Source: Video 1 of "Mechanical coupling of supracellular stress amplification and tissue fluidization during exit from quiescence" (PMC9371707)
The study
The authors grow confluent sheets of HaCaT cells, an immortalized human keratinocyte line, make them quiescent (reversible cell cycle arrest) by removing serum, give serum back, and study cell movement and mechanical forces in the sheet.

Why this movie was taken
It is the basic comparison of whole sheets under three serum conditions. Cells express mCherry-tagged histone H2B, which marks nuclei (shown in grey). Each panel is one entire round well of a 96-well glass-bottom plate, about 7.0 mm across. Left, "Proliferation": plated in serum-containing medium about 20 h before imaging, no further treatment. Middle, "Quiescence": serum-depleted for 48 h before imaging. Right, "Fluidization" (the authors' name for this condition): serum-depleted for 48 h, then given serum again (15% FBS) before imaging. Widefield, 4x air objective, four tiled images per well, 3.367 µm pixels as acquired. Images were taken every 16 min; the printed clock runs from 0 to 1600 min, and the 21 frames here would be about 80 min apart if evenly spaced. No scale bar is visible.

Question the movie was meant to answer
How do the position and distribution of cells across the well behave over time in each of the three serum conditions, and do the conditions differ?

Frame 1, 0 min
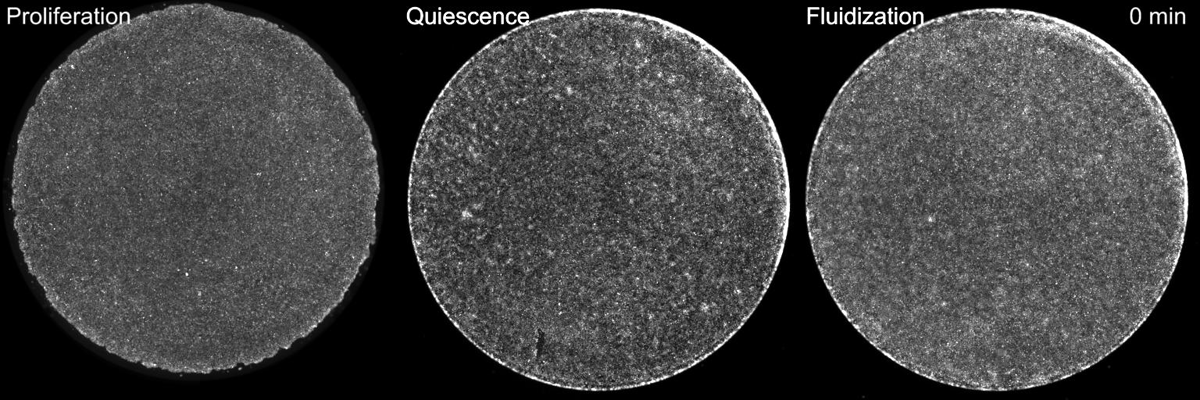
HaCaT keratinocytes form an epithelial sheet in which each cell grips the glass through integrins and its neighbours through cadherin junctions and desmosomes, so a pull by one cell is passed to the next. Serum growth factors and lipids drive both cell cycle entry and actomyosin-based crawling. Without serum the cells stop cycling but remain able to return, much as resting keratinocytes do when a wound exposes them to serum. The experiment asks whether that return also sets the sheet moving, and over what distance.

At time zero all three wells hold essentially continuous sheets, with H2B-mCherry nuclei spread from centre to periphery and no large-scale streams or swirls in their arrangement. The proliferating sheet is fairly even and has a ragged margin, probably just short of the wall. The two serum-depleted sheets reach a smooth circular boundary where H2B signal is concentrated, suggesting crowded or piled-up cells at the wall. The quiescent layer is patchier, with bright clusters and a small slit-like gap near its edge; the re-fed layer is more uniform. These are starting differences, so a serum response must be judged from later displacement. One still frame cannot show motion or cell cycle state.

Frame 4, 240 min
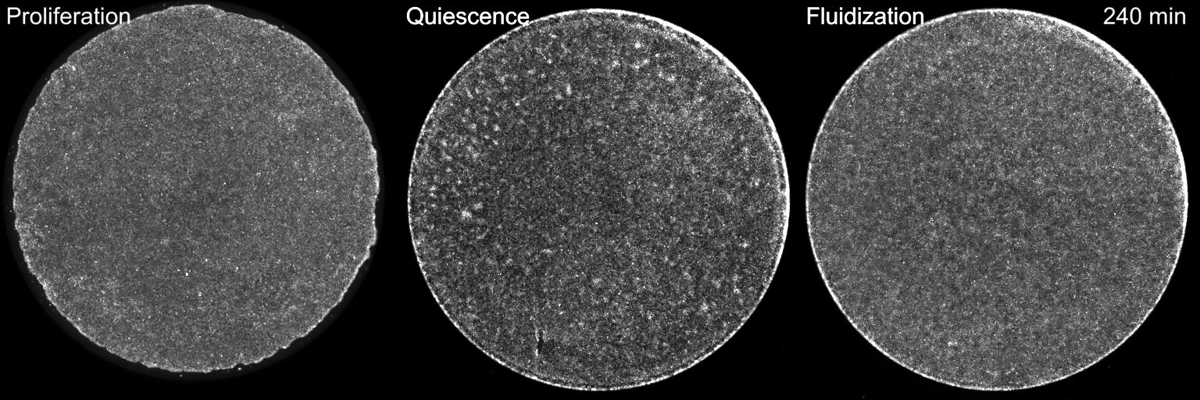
The re-fed keratinocytes are probably in the early phase of the serum response, when receptor signalling to Rho GTPases and new transcription remodel actin and adhesions. In re-stimulated HaCaT sheets mitosis starts only 25 to 30 h after serum (PMC6131553), so division is unlikely to drive this phase. Their fine nuclear pattern reshuffles more in the first 80 min than in the other two wells, and the patchiness eases; a bright spot fades by about 160 min to a few nuclei, perhaps as a loosely attached cell is lost. A separate traction recording from this study shows substrate forces and tension between cells already high at 144 min, so cells probably pull hard before they travel. By 160-240 min cells in the inner part of the well creep inward at under 10 µm/h, too slowly to reshape the sheet.

The starved cells keep their pattern. Clusters become more compact and distinct without travelling, perhaps through local contraction, and the slit near the edge narrows but stays open.

The proliferating sheet is not idle. On one flank, cells begin streaming toward the margin at about 10 µm/h, probably to fill free space beside the wall, and H2B signal rises about 14% across the sheet, as expected if nuclei are being added. The rest stays nearly in place.

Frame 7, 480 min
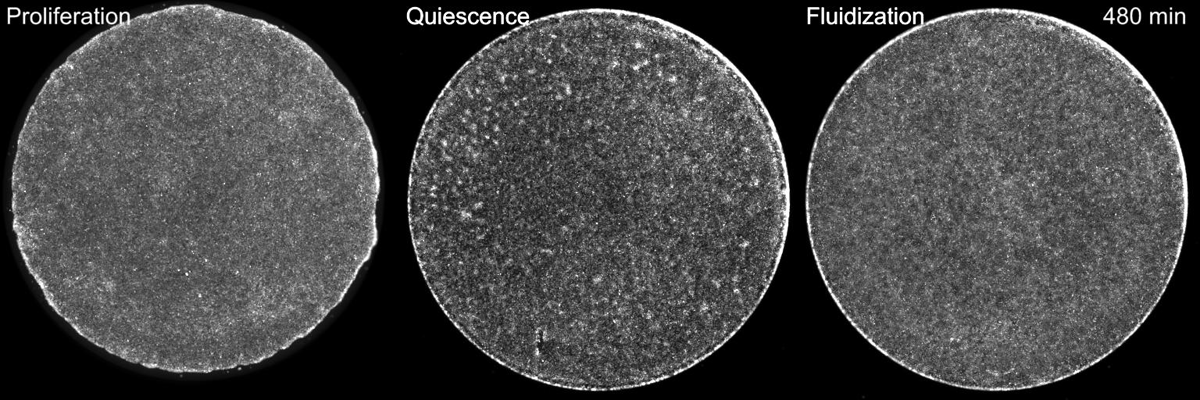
The re-fed keratinocytes now start flowing inward as a sheet, and the flow spreads outward from the middle. At 240-320 min cells about 1 mm from the point of convergence move at roughly 12 µm/h while those near the wall barely move; by 400-480 min most of the sheet moves inward at about 25-30 µm/h. This order suggests that a first inner region begins to draw together and that junctions, or polarity cues passed between neighbours, recruit cells further out. The side with the thickest rim joins last. H2B signal therefore gathers toward the centre and the crowded stretch of wall thins. One small cluster of bright nuclei barely shifts, as expected so close to the point where opposing flows meet. In a separate traction recording from this study, forces have already dropped by 464 min, so aligned movement may need less pull than starting it.

The starved cells keep their clusters in place; only the slit narrows and becomes partly bridged.

The proliferating sheet streams too, but locally and outward. Cells on one flank move toward the margin at up to about 20 µm/h, and a second stretch follows more slowly, so nuclei pile up at a margin that hardly advances. Its centre stays put. H2B signal is now about 22% above the start across the whole sheet, so crowding probably comes from added cells as well as streaming.

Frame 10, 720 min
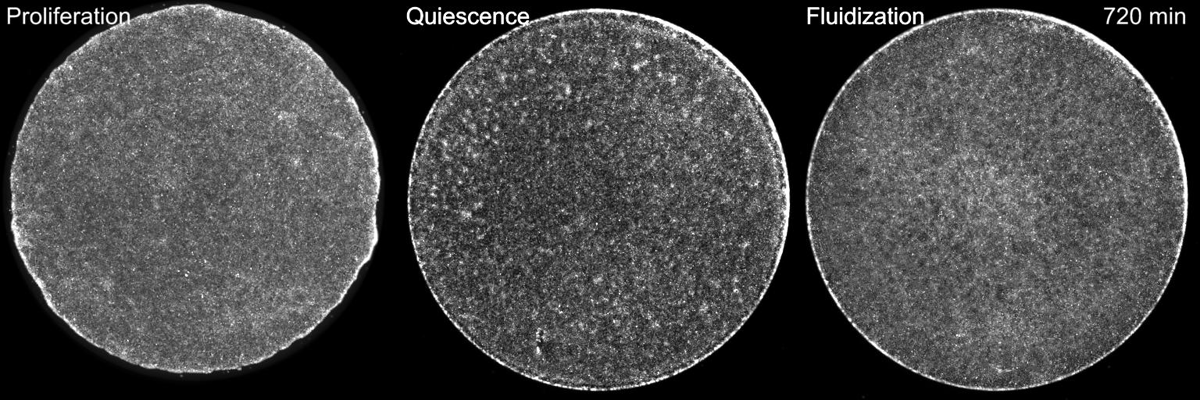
The re-fed keratinocytes are now at their fastest so far: the whole sheet converges on a region near the well's centre at about 33 µm/h, and the side that lagged has caught up. An earlier HaCaT study found a similar peak, 37 µm/h on average, 8 to 16 h after serum (PMC6131553). The faint central concentration of H2B signal grows into a broad dense zone, while tissue nearer the wall becomes sparser. The small nuclear cluster that barely moved earlier now drifts about a tenth of a millimetre, several cell widths, toward this zone. Such steady, aligned movement suggests neighbours coordinating their crawling through intact junctions; no gaps open. The inflow alone is more than enough to supply the added central signal, so division is not needed to explain it.

The starved cells keep their clusters, now near their sharpest, and the remnant of the slit stays in place, so they remain mechanically arrested at this scale.

The proliferating sheet is settling. The stream on its flank slows from about 16 to 12 µm/h, the margin edges outward by only about 0.02 mm, and H2B signal keeps rising, to about 30% above the start. Filling of the free space and crowding probably brake the movement.

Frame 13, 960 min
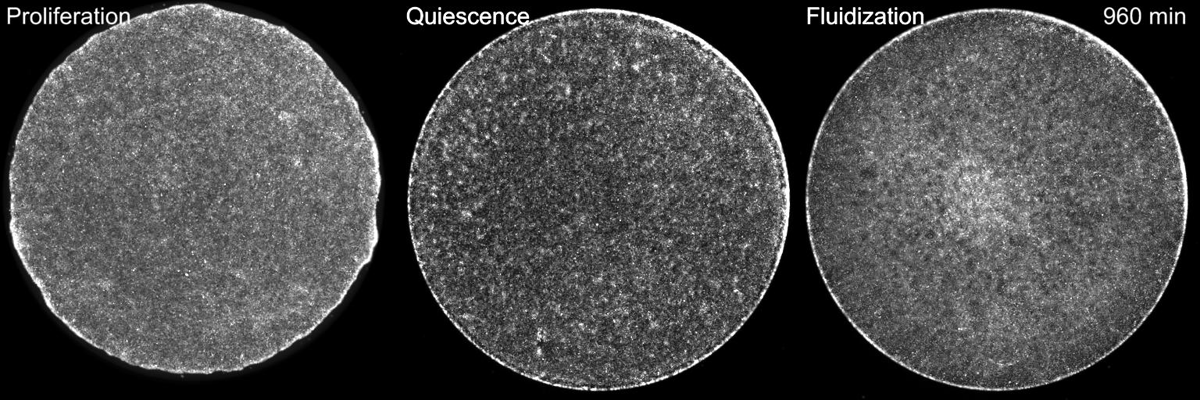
The re-fed keratinocytes keep converging radially, compressing the sheet's middle while its outskirts stretch. Nuclear landmarks in every sector head inward together, by about 0.12 to 0.13 mm in four hours, whereas the small cluster beside the centre moves just under 0.1 mm and cells at the point of convergence far less. That inward slowing explains why the broad central zone turns into a brighter core as H2B signal thins toward the wall.

A thin rim of nuclei stays at the wall, though it too is losing signal, so cells there probably remain anchored while tissue just inside is drawn out; no large tear opens, suggesting junctions hold. Division should still be rare at 16 h, since mitosis in re-stimulated HaCaT sheets was found to begin at 25 to 30 h (PMC6131553), and it could not produce this coordinated displacement.

The starved clusters lose some sharpness without travelling, probably by local loosening, and the slit's remnant stays put.

The proliferating sheet comes to a halt: the stream on its flank fades from about 8 µm/h to almost nothing. H2B signal still rises, to about 37% above the start. This looks like density-dependent arrest, or jamming, known from other epithelia where cell addition slows movement (PMC5990758). Serum alone therefore allows local streaming but not sheet-wide convergence.

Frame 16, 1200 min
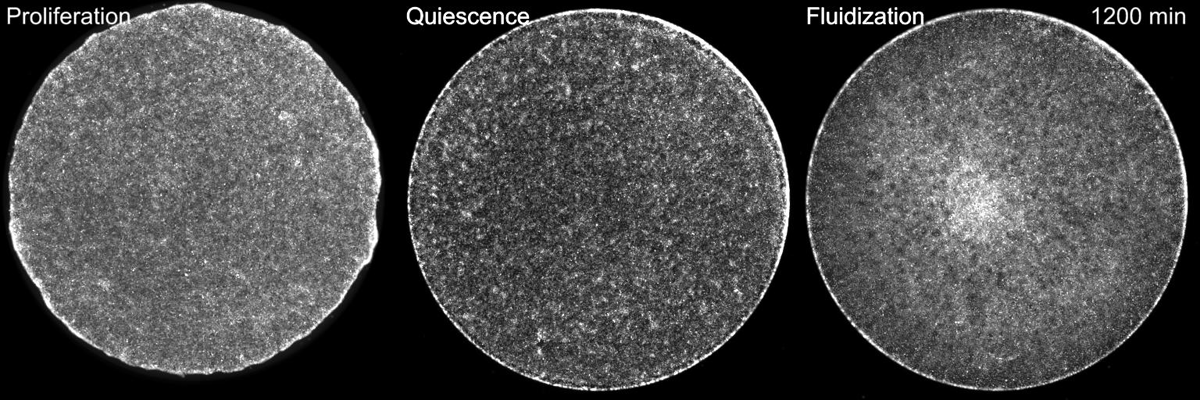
The re-fed keratinocytes continue to flow inward as a cohesive sheet, not as individually wandering cells. Small patches of weak H2B signal, which serve as natural landmarks, keep their shape and spacing as they move. Those on different sides of the core, at different distances, travel about 0.1 to 0.13 mm toward it in four hours, so convergence comes from all around.

Because tissue between about 1 and 2.5 mm from the core moves at nearly one speed, it is carried along with little change in its radial spacing. Cells instead crowd further in, where the core becomes denser and more sharply defined, while those just inside the wall thin out. The pace stays close to 30 µm/h, suggesting sustained crawling with junctions coordinating neighbours, not a single contraction. Inflow is nearly enough to account for the core's added signal; total signal in the well rises only by 2 to 3%, leaving a small part for DNA replication, division or reporter build-up.

The starved clusters hold their places, and a small dark remnant of the slit remains.

The proliferating sheet is now mechanically still, with less than about 1 µm/h of detectable movement anywhere broad, yet H2B signal continues to rise, to about 44% above the start. Its cells probably keep being added in place, without enough free space to flow.

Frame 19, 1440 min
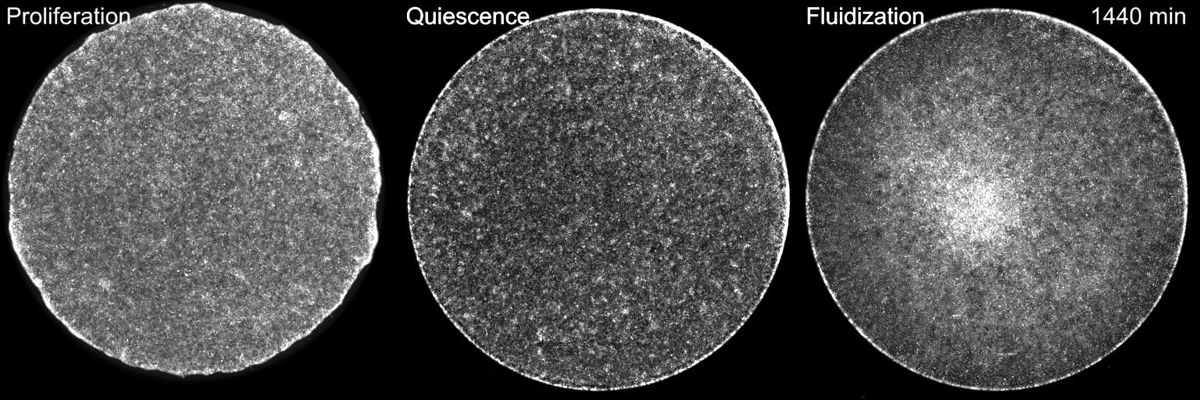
The re-fed keratinocytes are still converging, and the flow has not slowed across most of the sheet: cells more than about 1 mm from the core keep advancing at close to 30 µm/h, or 0.12 mm in four hours. Only those at and just outside the core slow down, to about 0.08 mm in four hours at 0.5 to 1 mm from its middle and 0.04 mm inside it. Fast cells thus run into slow ones, and the zone of compression moves outward. Crowding probably resists further inward crawling, since packed cells have less room to extend protrusions and push back on those arriving.

The core therefore brightens and widens, particularly on one flank. Arriving cells can supply essentially all of this. Total H2B signal in the well also rises by about 3%, so DNA replication, reporter build-up or a few early divisions may add a little; an earlier study places the onset of mitosis just after this time (PMC6131553). Neither can be resolved here. The outskirts thin without tearing.

The starved clusters soften slightly but stay in place.

The proliferating sheet remains still while its H2B signal climbs to about 50% above the start, so continued growth in a crowded sheet does not restart movement.

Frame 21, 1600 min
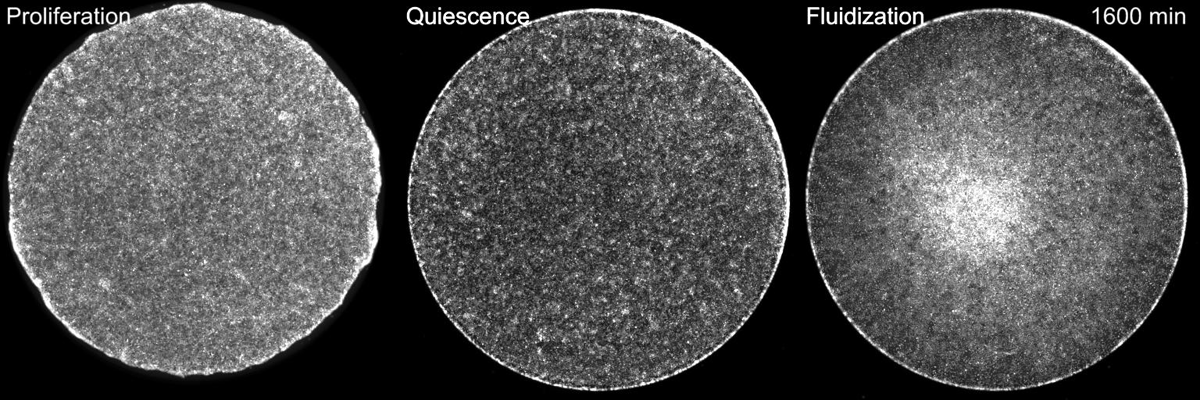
The re-fed keratinocytes are still packing into the core, which stays in place while it brightens and broadens. Cells more than about 1 mm away travel a further 0.07 to 0.08 mm in 160 min, close to their earlier pace, while those in the middle have all but stopped. Transport through intact junctions therefore still supplies cells, and crowding is the likely brake where they arrive. The core's signal is near display saturation and could include division, higher H2B content or overlapping nuclei, so its brightness cannot be read as cell number. In another re-fed well of the study, mapped by cell density, the centre likewise becomes denser and the outskirts sparser, which supports real packing.

The starved clusters stay in place, and a small trace of the slit persists.

The proliferating sheet holds its position, but its H2B signal is now about 54% above the start. The starved sheet rises by only about 2%, so this is unlikely to be a drift in imaging; added cells are the simplest reading, with more reporter per nucleus possible.

Over 1600 min, only the re-fed sheet reorganises across the whole well, flowing like a cohesive fluid; cells outside the core are carried about 0.6 mm. Starved cells stay put, and proliferating cells stream locally to the margin, then stop. Fresh serum, and initial differences in density or margin, may contribute to the contrast with proliferating cells.

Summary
HaCaT keratinocytes grip the glass through integrins and each other through junctions, so crawling cells can pull their neighbours along. After serum deprivation and re-feeding, the sheet first reshuffles locally and loses some patchiness (0-240 min), probably while signalling and transcription restore traction. Inward flow then starts in the inner part of the well (240-320 min), spreads outward and reaches most of the sheet by 480 min. It peaks at about 33 µm/h (480-640 min) and holds near 30 µm/h, about 0.12 mm in four hours. A rim of nuclei stays at the wall while the outskirts thin without visible tearing, suggesting that junctions hold. After 1200 min cells slow only in and around the core, probably because of crowding, so the core broadens while the rest keeps flowing. Inflow accounts for nearly all of the core's brightening; division should be rare before about 25 h (PMC6131553). Starved cells form compact clusters that soften in place, and their slit nearly closes. Proliferating cells stream locally toward the margin at up to about 20 µm/h, stop by 960 min, and gain about 54% in H2B signal, probably by adding cells.

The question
The conditions differ clearly. Re-fed cells move from a nearly even sheet (0 min) to a dense, slightly off-centre core with sparse outskirts (960-1600 min), each cell outside the core being carried about 0.6 mm. Starved cells keep their distribution. Continuously fed cells keep an even interior but fill in everywhere and crowd the margin, after local streams of about 0.2 mm. The movie answers the descriptive question clearly: compare 0, 960 and 1600 min, with 240-480 min showing onset. It answers the cause only partly. One well per condition is shown, starting density and margin differ, and the proliferating cells received no fresh serum at the start. Individual paths, divisions and forces are unresolved, and near-saturated signal prevents cell counting in the core.

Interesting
1. The re-fed core forms about 0.3 mm off-centre, away from the rim stretch that was initially thickest, and the sheet on that side joins the inflow last. Uneven starting density or wall anchorage may set the convergence point. The starved well has its thick rim on the same side, so plating may cause it. The offset and delay are clear; their cause is a guess. Replicate wells, patterned seeding or wells of other shapes would test this.

2. The proliferating sheet stops moving by 960 min although its H2B signal keeps rising. It may jam as cells are added. The arrest is clear, the cause probable. Counting nuclei at higher magnification, with division blocked in a parallel well, would test it.

3. Many small weak-signal patches stand out in the re-fed sheet by 960-1200 min, then become less distinct by 1600 min. They may be sparse areas, larger cells or tissue lifted out of focus. Confocal stacks with membrane and actin labels would distinguish these.

4. Starved cells sharpen into spaced clusters, most distinct around 560-640 min, that mostly soften by 1600 min. Local contraction followed by relaxation is possible, as are doming or loss of loose cells. The pattern is clear, the mechanism uncertain. Traction microscopy, myosin inhibition and confocal imaging would test it.

